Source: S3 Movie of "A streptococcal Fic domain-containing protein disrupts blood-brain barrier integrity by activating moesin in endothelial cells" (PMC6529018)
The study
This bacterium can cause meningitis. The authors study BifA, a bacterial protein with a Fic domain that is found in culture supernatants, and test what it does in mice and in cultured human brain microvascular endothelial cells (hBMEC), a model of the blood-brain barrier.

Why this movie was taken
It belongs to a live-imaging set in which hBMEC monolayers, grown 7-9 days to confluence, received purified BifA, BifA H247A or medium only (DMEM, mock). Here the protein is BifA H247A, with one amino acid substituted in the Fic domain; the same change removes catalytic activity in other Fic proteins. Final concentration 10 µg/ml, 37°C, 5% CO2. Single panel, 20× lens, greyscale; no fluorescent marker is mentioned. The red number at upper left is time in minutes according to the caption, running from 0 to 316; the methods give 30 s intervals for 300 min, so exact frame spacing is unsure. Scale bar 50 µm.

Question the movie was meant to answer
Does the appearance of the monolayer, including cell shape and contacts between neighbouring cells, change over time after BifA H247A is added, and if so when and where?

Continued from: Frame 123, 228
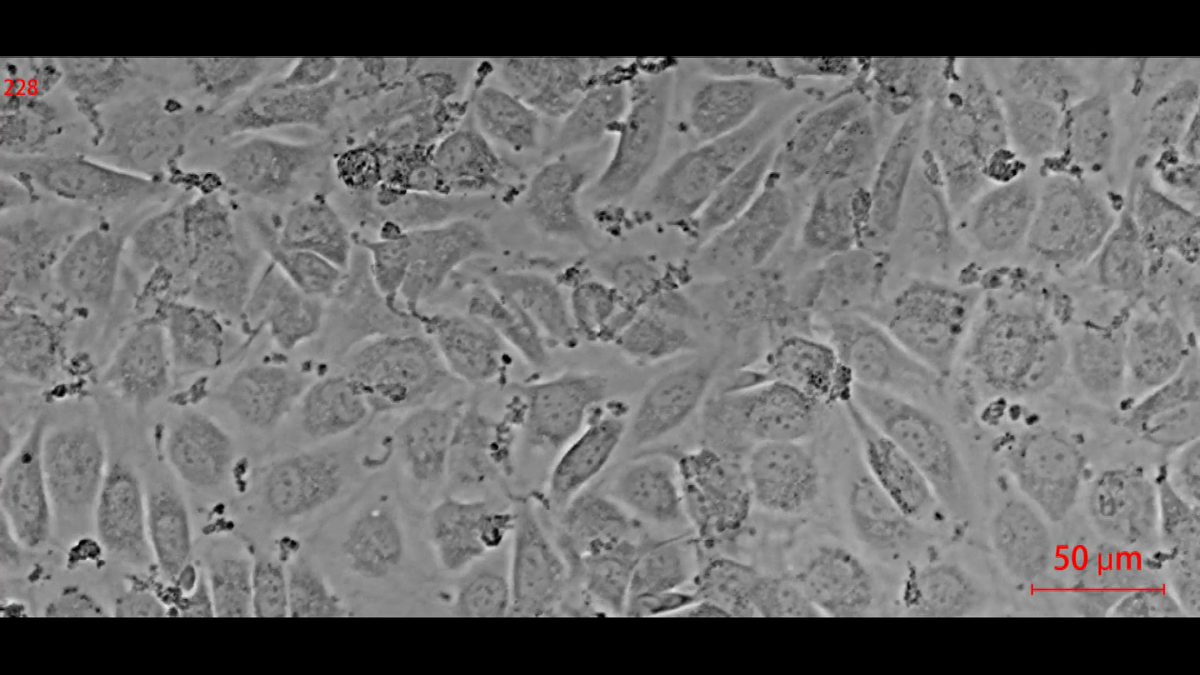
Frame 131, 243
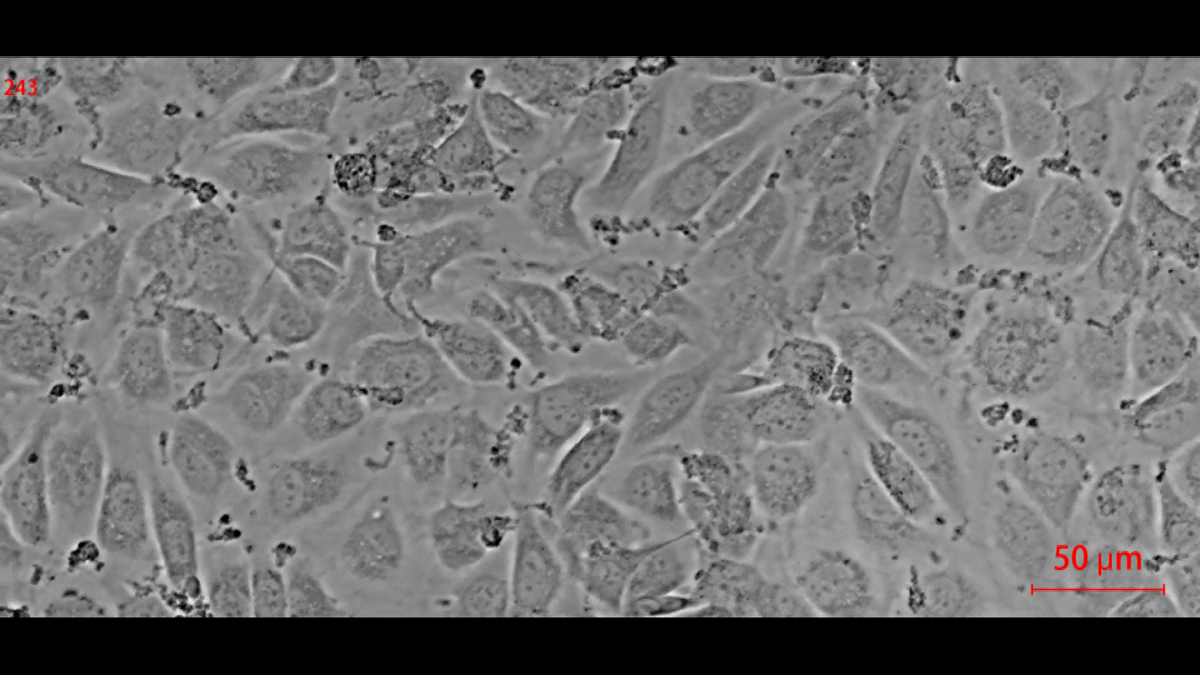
The endothelial sheet continues to trade contraction in one cell for relaxation in another. The small cell that had rounded among the dark remnants keeps its sharp outline to about 235 min, then loosens into a longer, less sharply bounded shape by 243. That recovery makes early death less likely and fits a temporary rise in actomyosin tension.

Close to the vacuolated cell, which is still round and intact, a broad granular cell instead draws into a triangle from about 235-237 min, with a straight, bright margin leading to its upper tip. Below it, a broad cell's free edge curves further inward while its ends stay anchored. Both shapes suggest tension carried between adhesion sites, probably along actin bundles. The oval cell below also develops a steeper side margin, though a narrow gap is possible there.

These are gradual, local changes, and the surrounding cells remain spread. The sheet still gives no sign of a coordinated response to H247A at about four hours, while junction sealing remains untested.

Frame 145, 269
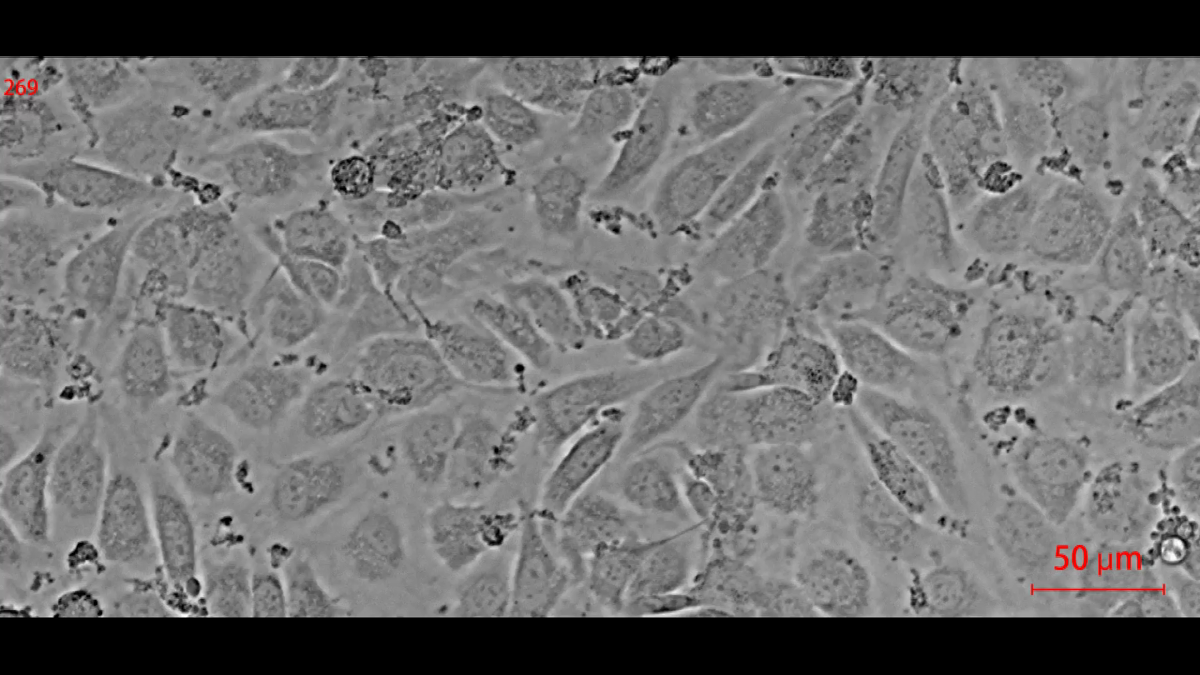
Two cells at opposite edges of the endothelial sheet burst into blebs within minutes, unlike the slow shape changes before. At the side edge, a spread cell with a steep, bright margin is present at 248 min; by 250 small round bodies cover it, a clear sphere bulges out at 252, and a crowded cluster remains at 260-269. As far as it can be followed, this is one of the daughters of the earlier side-edge division. At the opposite lower edge, a flat cell gains a thick dark rim between 263 and 267 min and is lumpy by 269. Blebs form where cortical actomyosin pressure lifts membrane off the cortex; apoptosis is likely, though swelling after membrane damage would also fit, and no marker separates them.

Near the lower centre, a granular cell loses its dark texture from about 252 min. Round bodies already lay along its margin, so it may be flattening, not dying.

Neighbours stay spread, so damage does not propagate. The triangular cell near the vacuolated one keeps its straight edge until about 256, then rounds and broadens, and the concave cell below flattens, consistent with tension relaxing. Sporadic loss occurs in many cultures; whether H247A contributes needs the mock comparison.

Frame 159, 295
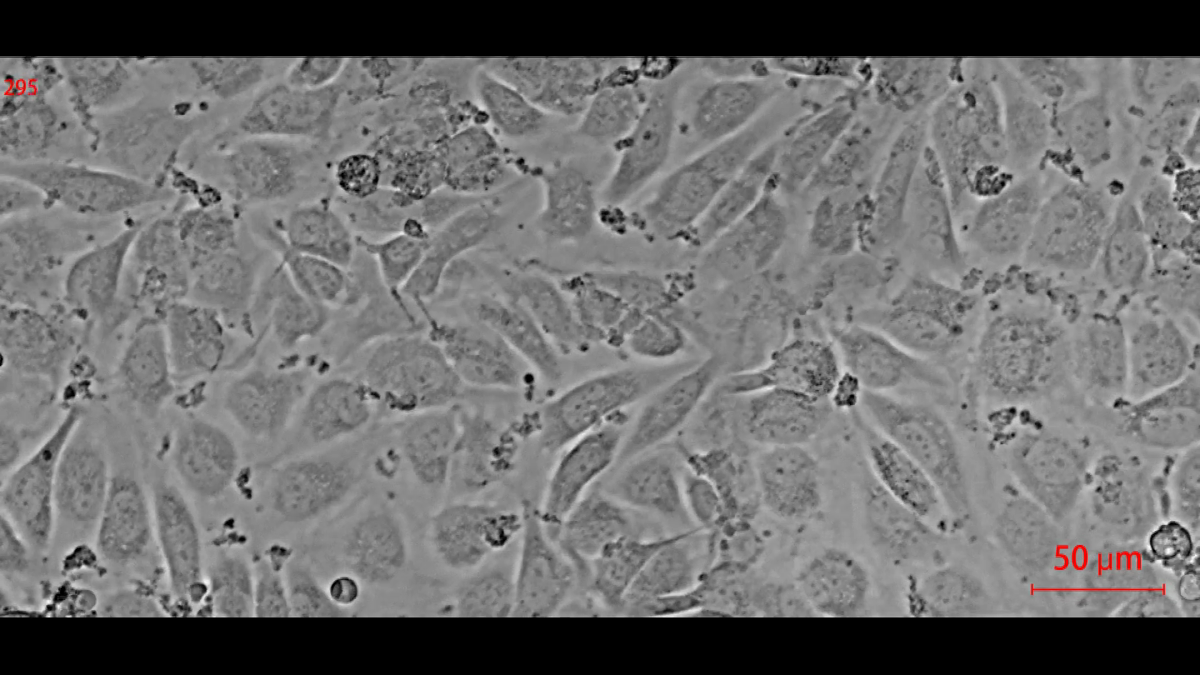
Cell loss or stress becomes more visible in the endothelial sheet, though still at scattered points. A third cell, at the side edge above the first blebbing one, gains dark knobs from about 273 min and draws into a compact, studded body by 286-295. The cell at the opposite lower edge pushes out a large clear sphere by 276 and becomes a clump of small dark bodies. In the first cell, the blebs instead draw inward around the bright sphere and form one compact ball by 291-295. All three fit cortical actomyosin driving blebbing and rounding, most likely apoptosis, although cells can also retract blebs and survive.

Near the lower edge, a smooth sphere about 10 µm wide appears fully formed at 276 min, where no cell had shrunk. It probably settled from the medium as a dead cell or large membrane vesicle.

Living cells keep remodelling. Left of the centre, two neighbours with blurred outlines become narrow, sharply edged bodies from about 286 min, probably through local actomyosin tension; a widening space between them is possible. Near the opposite side edge, a cell draws out a long upper tip, probably by actin-driven protrusion.

Cells around these sites stay attached, so there is no coordinated retraction nearly five hours after H247A; junction sealing remains untested.

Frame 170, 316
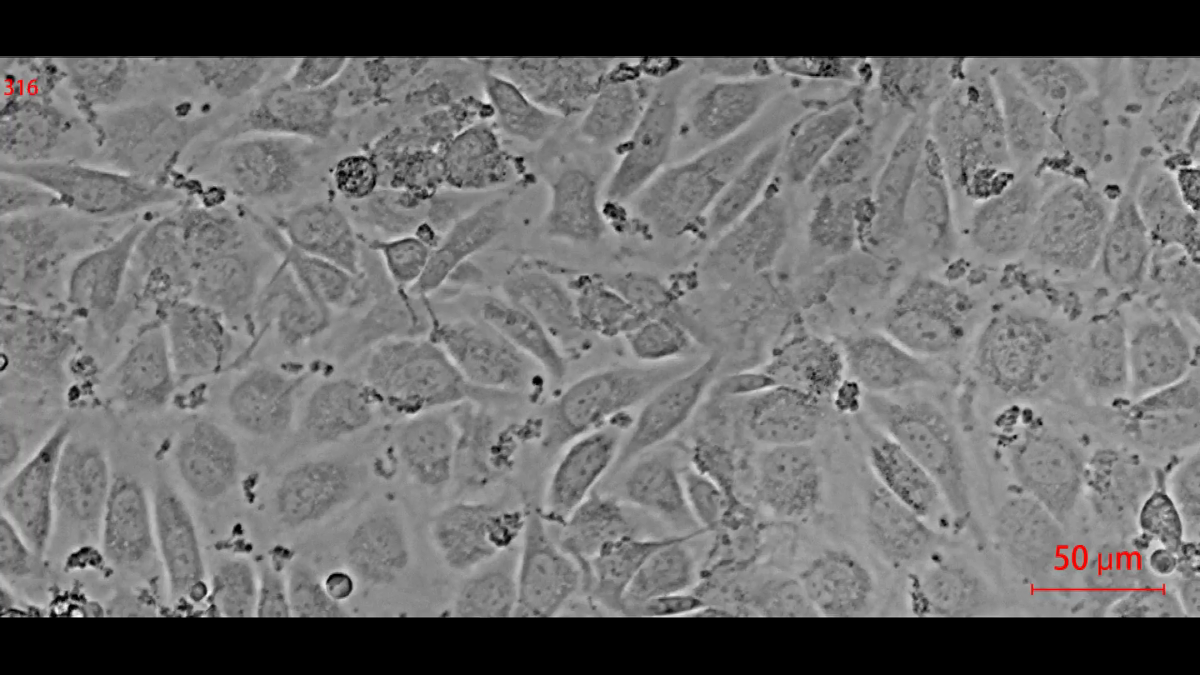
One blebbing cell at the side edge probably recovers as the movie ends. It is a compact, knobbed ball about 15 µm across at 295 min; by 299-303 its top joins a stalk that had formed above it, from 306 it is a darker teardrop, and by 316 it is a granular pear shape with the stalk still tapering toward nearby remnants. Blebs can be drawn back when actin and myosin rebuild the cortex beneath them, and renewed adhesion would then let the cell begin to spread. Exit from a second mitosis is very unlikely, because this cell seems to come from a division less than four hours earlier. The smooth spheres beside it may be shed vesicles or another dying cell.

The other two blebbing cells do not recover in view: the one above it stays a dark, compact body, and the one at the opposite lower edge is a ragged, refractile clump, so both are probably dying.

Near the centre, the lower cell of the pair stays compact with a dark lower margin, while its partner and other neighbours stay spread. The sheet remains attached, without coordinated retraction after H247A. Junction sealing remains untested, and mild effects need the mock and active-BifA movies.

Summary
Brain endothelial cells keep a sheet together while single cells divide, contract, spread and die within it. Here most cells stay spread from 0 to 316 min after BifA H247A. Two cells complete mitosis. At the side edge, chromosomes condense from about 50 min, form a plate at 60-71, separate at 73-75, and the cell cleaves at 77-78. The lower cell of the central pair elongates at 77-80 and splits at 82-84. All four daughters start to respread within about 20 min, so spindle, contractile ring and adhesion work with H247A present. Other cells change shape slowly and in opposing directions, as in a waisted cell (181-211) that broadens by 228, probably through local actomyosin tension.

Late on, three cells at the sheet's edges bleb abruptly, at 250, 265-267 and from 273 min. One, probably a daughter of the side-edge division, rounds by 295 and becomes a stalked pear by 316; the other two stay clumped. A vacuolated cell, abnormal from the start, stays round and about 17 µm wide throughout.

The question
Partly answered. Shapes and some contacts change locally, through division, reversible contraction and late blebbing, with no onset of sheet-wide contraction and no spreading gap. The clearest possible separation is between two neighbours left of centre, which abut at 0 and are narrower with a bright seam at 316. In the active-BifA movie S1, by contrast, a clear hole opens between cells by 110 min and persists to 334. The mock movies S5 and S6 show no comparable hole, yet gather refractile, blebbing bodies late, so late blebbing need not be caused by H247A. The second H247A movie, S4, shows an overlapping field from the same recording, so the two are not independent. The contrast fits a need for Fic activity, but these few fields cannot prove it, and unlabelled images cannot show whether junctions are sealed. Permeability measurements are needed.

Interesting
1. Two cells divide inside a sheet grown 7-9 days, while neighbours stay spread. The divisions are clear; whether the barrier leaks beside a rounding cell is unknown. Test with labelled chromatin, VE-cadherin and ZO-1, plus local dextran leakage.

2. Three cells bleb within about 25 min, and one reshapes into a pear. Late onset could reflect culture or imaging stress, or weak toxicity; recovery is moderately sure. Test by counting blebbing cells over time in replicate mock, H247A and BifA fields, with a caspase reporter and a membrane-impermeant dye.

3. From time 0 the sheet has smooth areas between bodies. These could be thin lamellae or real gaps, so baseline sealing may be uneven. The shapes are clear, the sealing unknown. Test with junction staining, electrical resistance and dextran passage before and after protein addition.

